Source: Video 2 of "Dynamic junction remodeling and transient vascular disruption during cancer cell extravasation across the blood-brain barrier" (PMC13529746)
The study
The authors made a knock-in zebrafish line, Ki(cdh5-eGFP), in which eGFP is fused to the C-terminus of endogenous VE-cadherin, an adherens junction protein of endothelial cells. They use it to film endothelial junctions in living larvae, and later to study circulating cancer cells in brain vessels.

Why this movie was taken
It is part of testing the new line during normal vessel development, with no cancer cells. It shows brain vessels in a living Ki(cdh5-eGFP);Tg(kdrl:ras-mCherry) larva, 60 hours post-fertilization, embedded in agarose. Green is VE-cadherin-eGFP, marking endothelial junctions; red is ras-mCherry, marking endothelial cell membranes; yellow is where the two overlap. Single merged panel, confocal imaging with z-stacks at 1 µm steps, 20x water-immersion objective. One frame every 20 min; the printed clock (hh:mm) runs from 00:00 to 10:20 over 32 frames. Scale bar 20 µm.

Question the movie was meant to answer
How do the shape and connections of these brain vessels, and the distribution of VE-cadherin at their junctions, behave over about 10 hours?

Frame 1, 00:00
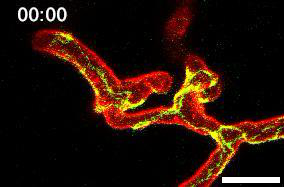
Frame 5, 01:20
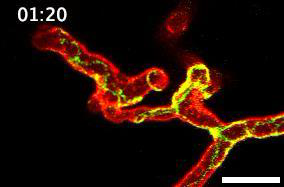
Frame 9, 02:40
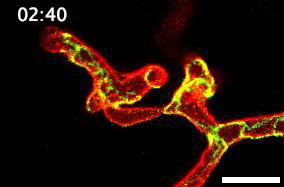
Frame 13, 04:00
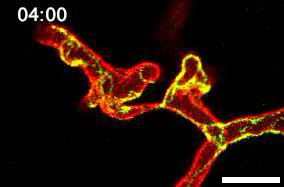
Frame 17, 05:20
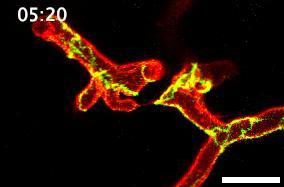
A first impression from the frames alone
The link comes apart in opposite directions: junction pair to one vessel, cell body to the other. Seen: the VE-cadherin line becomes a closed-ended pair. After an almost static first 80 min, its closed end moves toward the facing vessel by about 10 µm between 01:20 and 02:40, shrinking to a ring and then a spot. The membrane tube without seams left behind later shortens into the central vessel. Known: pruning in other zebrafish vessels passes through a one-cell, self-sealed stage. Inference: a neighbouring cell's extension withdraws first, and the remaining cell then retracts the other way. The static phase followed by steady withdrawal suggests a distinct start signal. Endogenous VE-cadherin levels make the order of steps easier to trust than an overexpressed reporter would.

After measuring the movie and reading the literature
Cells leave a pruned brain vessel in turn
In one small connecting vessel in a living zebrafish brain, the line where its cells meet draws back to one neighbouring vessel and leaves a stretch without visible seams, which then shrinks into the other vessel; the same sequence was reported in other fish vessels in 2013 and 2015.

This rests on one pruning event in one larva (1 of 1). Cells, nuclei and flow are not labelled, so the identity of the cells and the cause of the start cannot be tested here.

What is seen supports the first reader's sequence. At the start the VE-cadherin seam runs along the link and closes about halfway. For 80 minutes its end stays within about 3 µm. It then withdraws 9.9-10.9 µm toward the facing vessel by 02:40, slowing as it goes, whichever of four reference regions is used. The loop becomes a ring and then a spot. Measured across the full link, seam-positive columns fall from 63-83% to 0% in frames 8-12, while the right branch keeps 98-100%. The neck narrows from 5-7 to about 3 µm, and after 04:40 the membrane body shortens about 11 µm into the central vessel.

Some results cut against a simple reading. The junction tip on the facing vessel later moves 4-6 µm back toward the retracting cell, at 04:40-06:20, before recovering, so junction and body move the same way for over an hour. The lower branch dims. Green partly returns in the link window in frames 13-16, perhaps from the central vessel's own seam, which I did not separate. My first drift reference was itself remodelling; the other three give about 10 µm.

The best explanation is pruning by cell rearrangement: a neighbour leaves first, one bridging cell remains as a seamless tube, its ring closes to a spot, and it withdraws to the opposite side. The one-cell stage is inferred. A distinct start signal is not supported; published brain work shows flow falling before pruning. A contribution from cell death is unlikely but not excluded: it accompanied 8 of 55 brain events in one series, and no fragments are seen in this link.

The sequence is already in print. Lenard and colleagues described cells moving to opposing sides, a self-fused one-cell tube, and a last contact shrinking to a spot. Kochhan and colleagues showed with cell labels that one of two cells retracts first and that the ring then constricts to a point. The source paper reports ring retraction, the spot and disconnection from this very movie, without stating the two directions; its Figure 2 could not be opened. The five other movies, sampled, hold no second pruning event.

What remains is a clean example in one brain vessel with the endogenous protein. The back-and-forth of the tip is seen once, and its cause is untested.

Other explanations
1. Seam hidden or dim, not absent (about 8%). For: merged, compressed 8-bit movie; the lower branch dims in the same period; green partly returns in frames 13-16. Against: the end moves as a sharp continuous front, both loop sides were visible shortly before, the right branch keeps 98-100% of columns, and the full-width test gives 0% in frames 8-12.
2. Junction and cell body belong to one cell rearranging, with no neighbour leaving (about 5%). Against: link membrane stays in place while the green front passes over it. Single-cell labels, the deciding test, are missing.
3. Death of the bridging cell contributes (about 2%). For: 8 of 55 brain pruning events in a published series were accompanied by endothelial apoptosis. Against: no blebbing or fragments seen in the link; nuclei not labelled, so not excluded.
4. Drift, bleaching or scaling (under 1%). Three references move 1 px or less over frames 1-12; right-branch green is stable.
5. Start: discrete signal or gradual loss of flow. Cannot tell. Published brain data show flow falling before pruning.
6. Later tip movement: pull through the last strand, or the facing vessel reshaping itself. Cannot tell; no force test.

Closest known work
Nearest: PMC4401649 (Lenard 2015, opened). Subintestinal vessels and trunk arteries of zebrafish, 57 pruning events. Cells migrate toward opposing sides; a one-cell tube forms by self-fusion; the last cell moves to one branch while its contact with the opposite branch shrinks to a spot. Same order and directions.
PMC3795766 (Kochhan 2013, opened). Zebrafish eye vessel with multicolour cell labels and a truncated VE-cadherin reporter. One of two cells retracts first, leaving a seamless tube; the junction ring at the attachment constricts to a point as the vessel detaches. Same order, with the cell labels this movie lacks.
PMC4401640 (Franco 2015, opened). Mouse retina and zebrafish; cells migrate apart, 'anastomosis in reverse'.
PMC3419171 (Chen 2012, opened). Zebrafish midbrain pruning by lateral migration after flow falls; no junction label in the passages read.
PMC6031709 (Zhang 2018, opened). Zebrafish brain: 8 of 55 pruning events accompanied by apoptosis.
Left as new: only one example in a brain vessel with endogenously tagged VE-cadherin, which the source paper already presents.

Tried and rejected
Connected-component tracking of the seam end jumped between 133 and 164 px in frames 1-3 because the seam broke at the threshold; replaced by a front tracker. The crotch of the Y as landmark hit the crop edge and was dropped. The Y region as sole drift reference was then found to remodel; repeated with right branch, stem and left vessel, which lowers the travel slightly and keeps the result. The first seam window could miss the upper edge of the link; repeated at full width with the same 0% in frames 8-12. Not possible here: single-cell or nuclear labels, flow, z-sections, force test, a second event, Figure 2.

